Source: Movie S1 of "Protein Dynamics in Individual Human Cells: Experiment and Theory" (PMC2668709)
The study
The authors use clones of the human H1299 non-small cell lung carcinoma line, each with one protein tagged by EYFP as an internal exon at its own chromosomal locus. They film living cells over days and compare protein levels in single cells with models of transcription and translation.

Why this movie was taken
It is the transmitted light (phase contrast) view of the clone with tagged PRC1, a protein that organizes microtubules during cell division. Movies S2 and S3 give the yellow fluorescence and the overlay. This file is one grey-scale panel; no YFP or red segmentation signal is shown. No drug is mentioned. Cells grew in an incubated 20x microscope on fibronectin-coated glass. The caption gives 46 h and one frame per 20 min, but the file has 275 frames, which would be about 92 h at that interval, so the real timing is unsure. No clock or scale bar is visible in the first and last frames.

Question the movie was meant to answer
How do individual cells of this clone look and behave over successive cell cycles, as a reference for the fluorescence images?

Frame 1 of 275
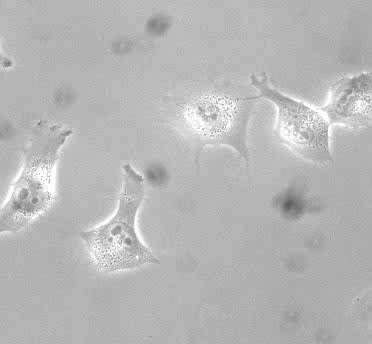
These H1299 lung carcinoma cells alternate between crawling on fibronectin in interphase and rounding up to divide. PRC1 crosslinks antiparallel microtubules and builds the central spindle that cytokinesis depends on. In other human cells its level rises through G2 into mitosis and falls afterward, so each cell's PRC1 trace needs a record of when that cell divides. Phase contrast supplies this here: EYFP-PRC1 is not shown, and contrast comes from differences in thickness and refractive index.

At the start, all the cells seen clearly are in interphase. They lie flat and anchored, and several nuclei hold dense nucleoli, the ribosome-producing bodies that disassemble in mitosis. Their exact phase, G1, S or G2, cannot be read from shape. The cell in the close-up is polarized: it extends a broad arm ending in a thick, dark edge, probably an actin-rich ruffle, while tapered corners hold its other end to the substrate. Granules, probably vesicles, lysosomes and lipid droplets, crowd the cytoplasm beside its nucleus, with a small cluster out in the arm. Direction of travel cannot be judged from one frame. The culture is sparse, leaving room to migrate and proliferate, although three neighbours already touch through slender processes or cell edges.

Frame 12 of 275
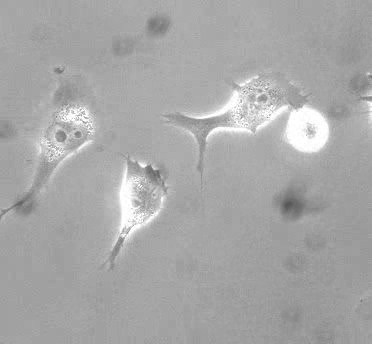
One cell has probably entered mitosis. The middle cell of the touching trio was still spread and ruffling early on, then thickened, drew in to a spindle shape held by two tapered ends, and became a smooth, bright sphere. In other cells, CDK1 drives this rounding by loosening adhesions, while RhoA-driven cortical tension and osmotic pressure round the cell, making room for the spindle. CDK1 also restrains PRC1's bundling activity until anaphase. The bright halo hides the chromosomes, so the mitotic stage is unreadable. A dying cell can also round up, but there is no blebbing; division would settle it.

The other cells stay in interphase and migrate. The close-up cell from the first note and the cell beside it both advance toward their ruffled ends while their rears narrow into tails, so those ruffles marked the front. The trio separates on one side as one neighbour withdraws, while the other pushes a lamella toward the rounded cell and trails two long processes behind.

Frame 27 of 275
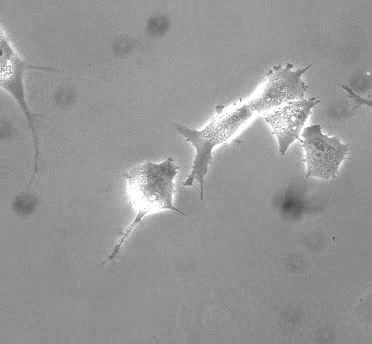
The rounded cell was mitotic: it cleaves into two similar daughters, which rules out the death alternative. Its neighbour, by inference in late G2 while still crawling, follows: it thickens, rounds up and divides within about seven frames of being spread. In other human cells, falling CDK1 activity at anaphase lets PRC1 bundle the central spindle, which helps direct RhoA to the equator, where an actomyosin ring constricts. Phase contrast shows only the resulting furrow.

All four daughters now spread and ruffle, as expected when cortical tension falls and integrin adhesions reform. The second mother kept a thin process anchored while round, and one daughter refills the same forked tracks, so retained adhesions probably guided its respreading, as retraction fibres do in other cultured cells (PMC7614879). Sisters still touch at narrow junctions. The matching PRC1 fluorescence movie shows a bright focus at each, so midbodies still link both pairs.

The far migrating cell crawls partly out of view, dragging a long tail. The cell beside the trio has begun thickening, either preparing to divide or simply contracting.

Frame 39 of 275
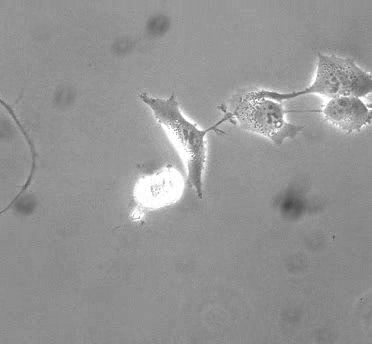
The thickened cell beside the former trio has very probably entered mitosis, favouring division over simple contraction. It first draws in its body while a long tail still holds the substrate. The tail then collapses within about two frames, leaving a small knob as the cell becomes a sphere. Rounding tension probably overcame the last adhesions. The sphere has now elongated, as expected if anaphase is starting, when PRC1 would begin bundling the central spindle. No furrow is clear, so a later split must confirm it.

The daughters of the earlier divisions have returned to interphase: they flatten, and dense nucleoli become distinct in several nuclei. In other cells, nucleoli reassemble as CDK1 activity falls and rRNA transcription resumes, although flattening also makes them easier to see.

These daughters disperse, drawing broad contacts into slender processes. The daughter nearest the rounded cell shrinks its arm toward a neighbour while keeping a lamella pointing away, possibly contact inhibition of locomotion. A straight thread still joins the first mother's two daughters. The matching fluorescence movie shows a PRC1 focus on it, so it is their persistent midbody bridge rather than a retraction fibre: the cells have crawled apart before abscission.

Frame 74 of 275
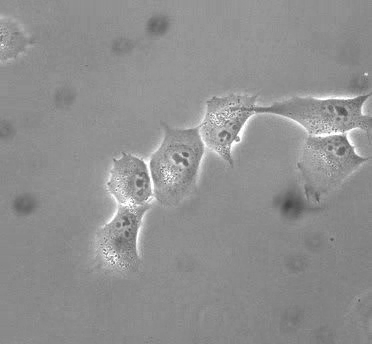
The sphere was indeed in mitosis: it has split into two daughters, confirming the anaphase reading. The daughter on the knob side first reaches out along the mother's collapsed tail, with a swelling travelling or forming in a thin process, and then fills it as a broad body. This again suggests that leftover adhesions guide respreading. Its sister stays compact against the neighbour for longer, then flattens. Nucleoli become distinct in both, and in the slower sister several dark bodies give way to fewer, larger ones, probably by fusion as rRNA synthesis resumes. In the matching fluorescence, both new nuclei are almost dark and PRC1 sits in one focus at the waist between them, while older daughters' nuclei are already refilling.

No other visible cell divides, so this stretch is mostly interphase. The earlier dispersal reverses: the neighbour broadens its thin arm into a contact, and the sisters rejoin after narrowing to a bridge, forming a chain. Contact inhibition is therefore a weaker explanation; cell-cell adhesion may hold them. The straight thread parts between frames 40 and 44, and its PRC1 focus retracts into one daughter, so the bridge was cut, probably by abscission, on the other daughter's side. The elongated cell's arm holds a PRC1 strand, so it probably contains the second mother's uncut bridge.

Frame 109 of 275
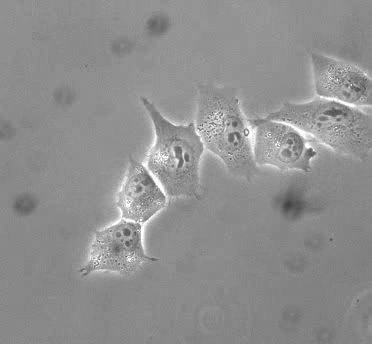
The system stays in interphase: no visible cell rounds up and the six chain cells stay six, while growth continues, presumably with DNA replication in some. The matching fluorescence movie shows nuclear PRC1 climbing gradually in the chain cells throughout this stretch, about twofold in one and severalfold in the youngest pair. Its rise therefore starts well before mitosis rather than waiting for late G2, although phase contrast cannot say which phase each cell is in.

Migration now closes the chain's gap. The elongated cell's arm thins to a taut thread yet keeps its hold on the neighbour, then shortens as its cell body broadens toward it. The PRC1 strand inside the arm is gone by about frame 84, so the sister bridge has probably been cut while adhesion keeps the arm in place. The cell beneath crawls into the space and meets the neighbour by about frame 103. Its ruffles then shift from the leading tip to free edges, ending on the far side, so contact may suppress protrusion locally while adhesion holds the cells together; contact inhibition is therefore not excluded. Another cell enters ruffle-first and docks on the elongated cell.

A small refractile body stays with the neighbour throughout. It carries PRC1 in the fluorescence movie, so it is a midbody remnant rather than debris.

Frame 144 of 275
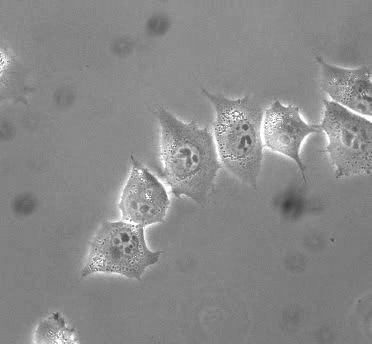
The culture stays in interphase: the visible chain cells remain flat and keep nucleoli, with no rounding or furrow, while two more cells enter the view. The main change is in migration. The small cell that had met the neighbour leaves by frame 115 toward its far-side ruffles, supporting contact inhibition of locomotion. The effect is temporary: by frame 121 a dense ruffle forms on the side facing the neighbour, and the cell turns back, probably as Rac-driven actin assembly shifts there and RhoA-driven contraction dominates behind.

Meanwhile the elongated cell's arm stretches to a thread. The returning cell moves along or beneath it, touches the neighbour again with a fine tip by about frame 126, and then wedges itself between the two, trailing a pointed tail. By frame 144 it has a broad contact with the neighbour but only a narrow bridge to the elongated cell, which has spread again. Its nucleoli look paler, perhaps because it has thickened; early mitotic entry is possible but unproven. The neighbour's midbody remnant leaves the cell margin and comes to lie over the granular cytoplasm, still refractile and still PRC1-positive at frame 144, sometimes as a small ring. The neighbour may be carrying it on its surface or taking it in; these frames cannot tell.

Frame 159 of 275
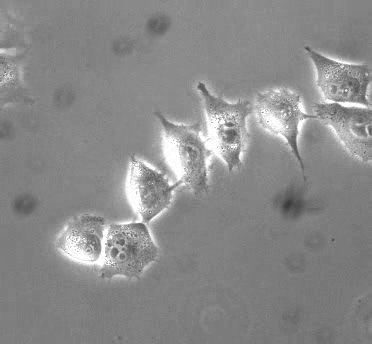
The culture stays in interphase, and its main event is a migrating cell joining the end of the chain. The newcomer crawls in behind a dense, probably actin-rich ruffle, stretches out, and reaches the end cell by about frame 151. Its rear then collapses between frames 153 and 154, presumably as myosin contraction releases the trailing adhesions. It slides along the end cell until they lie side by side, while its ruffle stays on the margin facing away from the shared border. The end cell meanwhile retracts its pointed corner beneath the newcomer. Both responses fit local suppression of protrusion at contact, with adhesion probably holding the pair together.

Elsewhere, chain cells narrow and thicken, and one broad contact is reduced to a thin arm. Their nucleoli blur, while the flatter end cell's stay crisp, so thickness is part of the reason. In the matching fluorescence, PRC1 is still confined to every nucleus, so no envelope has broken down, but it is brightest in the third cell along the chain. For that cell, late G2 or early mitotic rounding is as likely as simple contraction. The wedged cell remains spread and tailed, so the mitotic entry suggested earlier is not supported. Its bridge to the elongated cell thins, then shortens as that cell extends toward it.

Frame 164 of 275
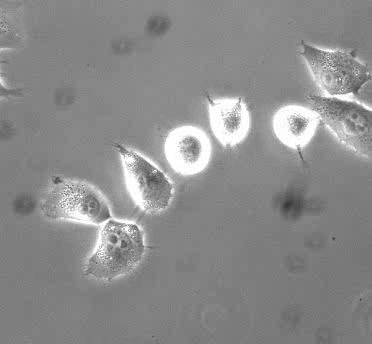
Three neighbouring chain cells have very probably entered mitosis almost together. The first draws in from frame 160 and becomes a sphere by about 162, leaving fine fibres anchored around it. The wedged cell pulls in most of its tail, and the neighbour collapses from spread to nearly round in about two frames, keeping two pointed attachments. EYFP-PRC1 should be near its peak in all three, though largely held from bundling until anaphase. Blebbing is absent, but only division will exclude death.

Followed back through the chain, the neighbour and the wedged cell are sisters, the first mother's daughters, and the first cell to round is a daughter of the second mother. The sisters' close timing probably reflects shared ancestry, but the third cell's own sister, the elongated cell, is still flat, so ancestry cannot explain the whole cluster. From birth to rounding takes about 140–150 frames: 23–25 h at 10 min per frame, which suits the captioned 46 h better than 20-min sampling.

The newcomer and end cell remain in interphase, with distinct nucleoli. They swing apart, their contact shrinking to a point while ruffles work at free edges, consistent with contact inhibition of locomotion.

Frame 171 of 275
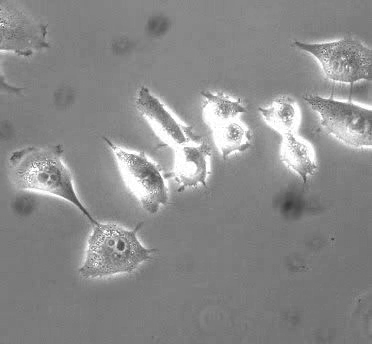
All three rounded cells complete cytokinesis, which confirms mitosis and rules out death. The first elongates at frame 165 and is cleaved a frame later. The other two finish rounding and stay spherical through frame 167, and both are furrowed by frame 169. Each mother spends roughly four frames as a sphere before cleaving, about 40 min at the 10-min interval I inferred, which is plausible for mitosis. PRC1 should now be bundling the central spindles and gathering at the midbodies, before its level falls.

Respreading starts almost immediately, mostly away from the furrows, where Rac-driven actin assembly probably resumes first. One daughter follows the line of its mother's tail, and another grows two points where its mother had two attachments, again suggesting guidance by leftover adhesions. Sisters remain joined at narrow waists; abscission cannot be judged.

The newcomer and end cell keep their nucleoli. One crawls away behind a ruffle, drawing their contact into a long tether, so adhesion outlasts the separation.

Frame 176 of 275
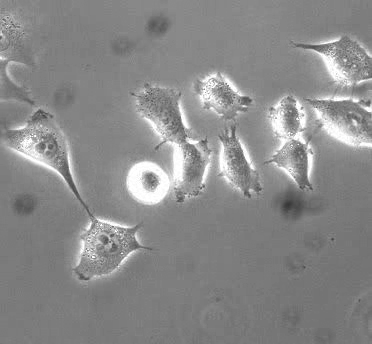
A fourth chain cell, beside the new daughters, very probably enters mitosis. It is still tapered at frame 172, draws in by 173 and is a smooth sphere by 174, so its adhesions yield within about two frames. It has no furrow yet; its dark centre could be condensed chromosomes or simply thickness, so the stage is unreadable. Four entries within about 15 frames make a cluster, but these cells come from all three early mothers, and the sisters of two of them, the elongated cell and the chain's end cell, are still in interphase. Shared ancestry therefore explains at most the one sister pair; common surroundings or chance may account for the rest. EYFP-PRC1 should be high here while falling in the daughters.

All six daughters keep respreading with spiky, ruffled edges, but distinct nucleoli are not yet clear. One sister pair pulls apart: its waist narrows through frame 174 and a gap opens by 175. In the matching fluorescence the midbody's PRC1 focus goes with the lower sister, while the upper one keeps the remnant inherited from its mother. Opposed crawling probably stretched the bridge, and abscission on the upper sister's side is likely, although a fine thread could escape detection. The other pairs remain narrowly joined.

The tethered interphase cells stay linked, ruffling away from their shared thread, while the crawling cell's ruffle shifts to a new margin.

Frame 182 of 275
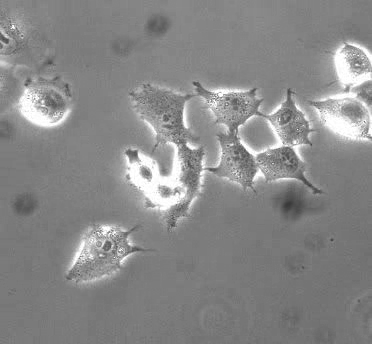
The fourth rounded cell divides, which confirms mitosis. It stays spherical through frame 179 and is cleaved by 180, after about six frames as a sphere, slightly longer than its three neighbours. PRC1 should now be gathering at the midbody between these daughters. They begin respreading within two frames, one pushing a dark, probably actin-rich protrusion from the pole opposite the furrow.

The six older daughters flatten, and nucleoli reappear in several, marking their return to interphase. Their spreading edges meet: the separated sisters touch again, and with the adjacent sister pair they form a ring of four around bare substrate.

The interphase tether breaks free of the end cell between frames 179 and 180 and retracts fully by 181, showing that it was under tension. Its owner becomes compact but keeps a ruffle on the far side, so recoil explains the rounding better than mitosis, though early entry is possible. A far neighbour also loses its long process and thickens, perhaps preparing to divide.

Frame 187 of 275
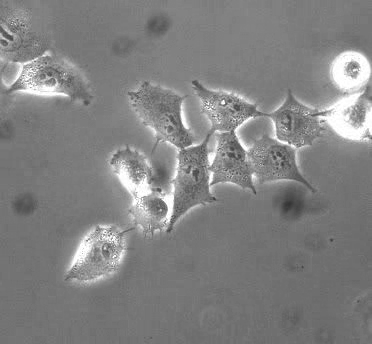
A fifth cell, beside the ring of daughters, very probably enters mitosis. It already has a compact, fibre-edged body at frame 182 and becomes a sphere by 184, so the thickening of that far neighbour was probably early rounding. It remains uncleaved through 187. Its dark centre could be condensed chromosomes, but the stage is unreadable. EYFP-PRC1 should be high here, awaiting anaphase. The cell below it also thickens but keeps a process on a ring cell, so mitotic entry there is uncertain.

The newest daughters respread. One turns spiky protrusions at the pole opposite the furrow into a ruffled fan, while its sister flattens enough to show a nucleus with a dark nucleolus. They still share a narrow waist. The six older daughters show distinct nucleoli, and their widening contacts join them while a lamella begins to fill the bare centre of the ring.

The recoiled tether owner flattens again by 185–186, with clear nucleoli and a ruffle moved to a new side. This argues against mitotic entry and supports recoil followed by repolarization.

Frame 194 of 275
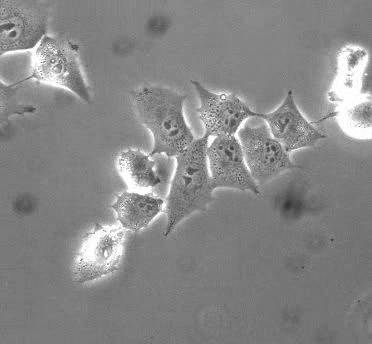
The fifth rounded cell completes cytokinesis, confirming mitosis. It remains spherical through frame 190 and is cleaved by 191, after about seven frames as a sphere, resembling the fourth cell more than the faster trio. Its daughters stay paired but grow irregular, spiky margins by 194, suggesting that mitotic cortical tension is relaxing. The cell below them now rounds strongly, keeping only a thin process on a ring cell, so a sixth mitotic entry is likely; division must confirm it. EYFP-PRC1 should be high there and start falling in the new daughters.

The previous mitosis's daughters recover unequally: one flattens, shows several nucleoli and touches both neighbours, while its sister stays compact with a dark ruffle facing the bare substrate.

One ring daughter extends its lamella into the ring's bare centre while its outer tail shrinks, so it is probably crawling inward rather than simply spreading. The chain's end cell withdraws its pointed tail and thickens, but a visible nucleolus leaves contraction and early mitotic rounding equally possible.

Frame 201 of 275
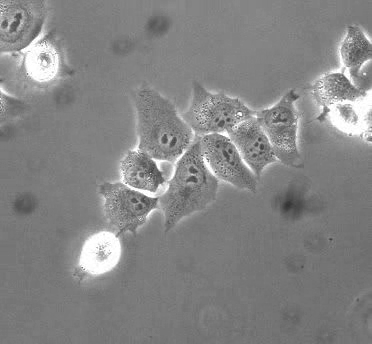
The sixth mitosis is confirmed: the mother stays spherical through frame 198 and has divided by 199, so its earlier thickening was preparation for division. Its last process on the ring cell thins and is gone by 197, as expected when adhesions yield to rounding tension. PRC1 should have bundled the central spindle just before this cleavage. A daughter already extends a dark, probably actin-rich ruffle. Beside them, the fifth mother's daughters flatten, initially with spiky margins.

The chain's end cell withdraws gradually into a smooth, bright oval, leaving a small anchored remnant; a seventh mitotic entry is likely, though unproven. A cell away from the chain also rounds, losing its pointed tail by 197, but a thin skirt surrounds its bright centre afterward. In the matching fluorescence its PRC1 keeps to a compact, nucleus-sized patch, so the nuclear envelope is probably intact: this is recoil or rounding ahead of mitosis, not mitosis itself.

The slower daughter of the fourth mitosis finally shows nucleoli, indicating interphase. Ring cells close most of the bare centre, while the outer daughter retracts its side corner by 199 and broadens against its neighbour.

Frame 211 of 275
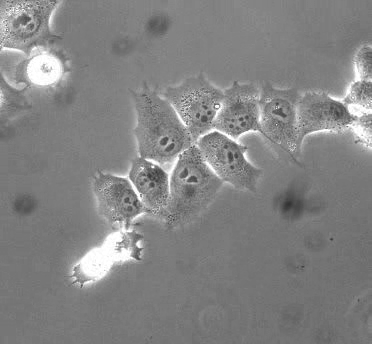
The chain's end cell was in mitosis, the seventh: it loses its oval shape, is a sphere from frame 203 to 205, and has been cleaved by 206. PRC1 should now be concentrating at the midbody between its daughters. They stay bright and joined through 209, then spread by 211 mainly at the poles away from the furrow. One puts out spikes where its mother left an anchored remnant, again suggesting adhesion guidance; the other forms a dark, probably actin-rich ruffle.

A sixth-mitosis daughter sends a pointed process toward the ring, contacts its outer cell by about 204, and then pours its body in behind, flattening into a broad contact by 211. Its ruffles work on the free upper margin, consistent with protrusion being suppressed at contact. The ring cell next to that outer cell moves a lamella upward while shrinking its lower end.

The rounded cell away from the chain remains uncleaved about 14 frames after losing its tail, much longer than the other mothers. The matching fluorescence argues against a mitotic delay: PRC1 stays nuclear through about frame 209 and only then begins to spread into the cytoplasm, so the nuclear envelope is probably just opening. The cell rounded long before it entered mitosis.

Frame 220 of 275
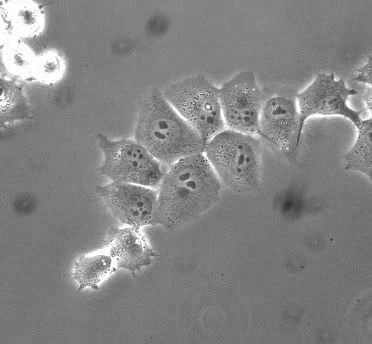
The long-rounded cell away from the chain was mitotic: it stands as a clear sphere from frame 213 to 217 and is cleaved by 218. In the matching fluorescence PRC1 floods the whole cell only at about 212, so from envelope breakdown to cleavage takes about six frames, no longer than in other mothers. It entered mitosis late after recoil or early rounding; it was not arrested. Its neighbour is still spread at 215, rounds by 216 and appears split by 219, near the edge of view. PRC1 should now be concentrating in their midzones and midbodies.

The seventh mitosis's daughters flatten over retained spikes until their nuclei become visible, still joined narrowly.

Next to them, two interphase cells rearrange. One draws its lower end out from between its neighbours by 219 while pushing a process toward free substrate; the other spreads into the vacated space and meets the ring cell. Contractile withdrawal coupled to new protrusion probably drives this swap. The ring tightens, narrowing one remaining gap to a point, and contacts broaden into a compact sheet.

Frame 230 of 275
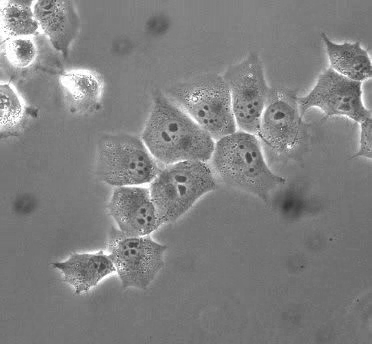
The latest daughters leave mitosis at unequal speeds, while the main sheet stays in interphase. The outer daughter of the long-rounded mother pushes a dark, probably actin-rich ruffle from the pole opposite the furrow by frame 222, then pulls away from its sister. It trails a refractile knob that draws in against its rear by 230. In the matching fluorescence the pair's PRC1 focus travels with this daughter, close to the knob, so it is carrying off the midbody; fine fibres still point back to the sister, so abscission remains unproven. Its sister is still round over a thin skirt at 230, perhaps because cortical tension relaxes or adhesion recovers more slowly. Two flat cells with nucleoli now lie beside them, supporting the neighbour's division.

The seventh mitosis's daughters show nucleoli one after the other, the sheet-side one by about 225 and the outer one by 230, where it also extends a point away from its sister. EYFP-PRC1 should be falling in all these daughters.

Sheet cells protrude mainly into free substrate: one fills the span between two pointed corners with a broad lamella, while another extends outward at its lower edge. Their nucleoli stay distinct.

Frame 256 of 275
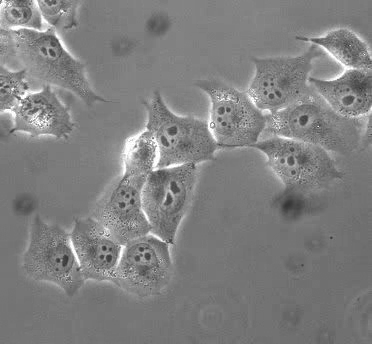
The outer daughter of the long-rounded mother completes its escape and joins the main sheet, though it has not fully flattened. At frame 234 a thin thread with a swelling leads back toward its sister, and the matching fluorescence places the pair's PRC1 focus beside that swelling, probably the midbody. The thread is gone by 239 while the focus stays with this daughter, so the bridge has probably parted on the sister's side. The daughter docks on a sheet cell, aligns along its edge behind a dark, probably actin-rich ruffle, and wedges between two cells by 256. Its sister has flattened, with nucleoli visible by 239.

A cell partly out of view is a bright sphere by about 234, protrudes by 243, and by 256 two spiky, spreading cells lie there. The furrow lies out of view, but PRC1 disperses through this cell at about 236 and is gathered into one bright focus by 251, as at the other midbodies, so it very probably divided.

The sheet stays in interphase, with distinct nucleoli, while migration remodels it. Its right-hand cells crawl outward and join the next group, drawing one contact into a taut thread. At the opposite end, a sheet cell and the seventh mitosis's daughters slide into a row. Adhesion evidently permits contacts to stretch and neighbours to change.

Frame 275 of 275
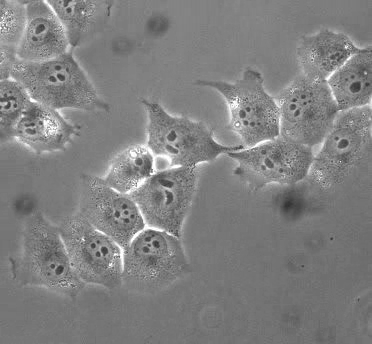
The culture ends its recording in interphase: no visible cell rounds up or cleaves, and nucleoli stay distinct through most of the group. In the matching fluorescence, most nuclei are accordingly dim, with midbody remnants as bright points, but PRC1 has already risen in the two daughters of the first cell to divide in the later wave. If the cycle of roughly 140–177 frames holds, the cells of the dense mitotic wave would next divide after the movie ends.

Migration continues to exchange neighbours. In the right-hand group, one cell slides around its lower neighbour behind a broad lamella, leaving a small gap by frame 262. The upper cell pushes into that gap and by 269 reaches the lower cell, separating the pair beside it. Adhesions probably break and reform as protrusion fills free space; ruffles at 275 again work on free margins.

The wedged daughter stays thick and bright until about 272, then flattens outward and shows a nucleolus, so it was recovering slowly. Its clear vesicles may be macropinosomes. The two spiky cells partly out of view also flatten and show nucleoli, supporting their origin by division, although the furrow was never seen.

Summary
H1299 cells alternate between a long, flat, crawling interphase and a brief rounded mitosis. Three cells divide within the first 40 frames. Their six daughters then stay in interphase, with visible nucleoli, until about frame 160. From frames 160 to 220, seven chain cells and one cell away from it round up and cleave, and a neighbour probably does too. Another division is very likely near frames 234–251. Most mothers stay spherical for about three to seven frames. Mitotic tension pulls adhesions free; after the furrow closes, daughters push out ruffles, flatten and regain nucleoli at unequal speeds. In interphase, cells crawl ruffle-first, join, part and swap neighbours, turning sparse cells into sheets by frame 275. PRC1 is not visible here, but the frame-matched fluorescence movie shows it leaving the nuclei at division, gathering at midbodies and refilling nuclei gradually through interphase. At an inferred 10 min per frame, the movie lasts about 46 h.

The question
The movie answers it well as a reference. Behaviour through division is clear: flat interphase cells (frame 1), rounding (164–167, 176), cleavage (166–169, 180, 206), respreading (176–187) and return to interphase with nucleoli (201, 275). These landmarks align frame for frame with the EYFP-PRC1 movie. Successive cycles can be followed for all six early daughters: they divide 140–177 frames after birth, about 23–30 h at 10 min, though the frame interval remains an inference. Shape alone can mislead: one cell stayed rounded for about 14 frames while its PRC1 was still nuclear, before normal mitosis. G1, S and G2 cannot be separated and halos hide chromosomes; midbodies and bridges need the fluorescence. There is no untagged control.

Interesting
1. Division times cluster, but kinship explains only part of it. One sister pair divides a frame apart (168, 169); the other two pairs divide 33 frames (166, 199) and 26 frames (180, 206) apart. The four closest entries come from three mothers. Local conditions or chance could contribute, and three pairs are few. Confidence in the timing is high, in any cause low. Tracking many lineages with a FUCCI reporter, comparing sisters, cousins and unrelated neighbours, would test it.

2. Daughters often respread along their mother's former processes (frames 27, 74, 171, 211). Retained adhesions or deposited matrix may carry shape memory through mitosis, as retraction fibres do in other cultured cells (PMC7614879). Confidence is moderate, because open space could also direct spreading. Imaging active integrin and actin on micropatterns, or cutting retraction fibres with a laser, would test it.

3. Sisters recover unequally: one daughter of the cell dividing at frame 218 ruffles by 222 and carries off the PRC1-marked midbody, while the other is still round at 230 and flat with nucleoli by 239. Unequal adhesion, neighbour contact or inherited contents might explain this. The difference is clear, but its cause is a guess. Cortical tension, RhoA and Rac reporters in isolated versus touching sister pairs would separate these explanations, and scoring which sister keeps the midbody would show whether inheritance matters.

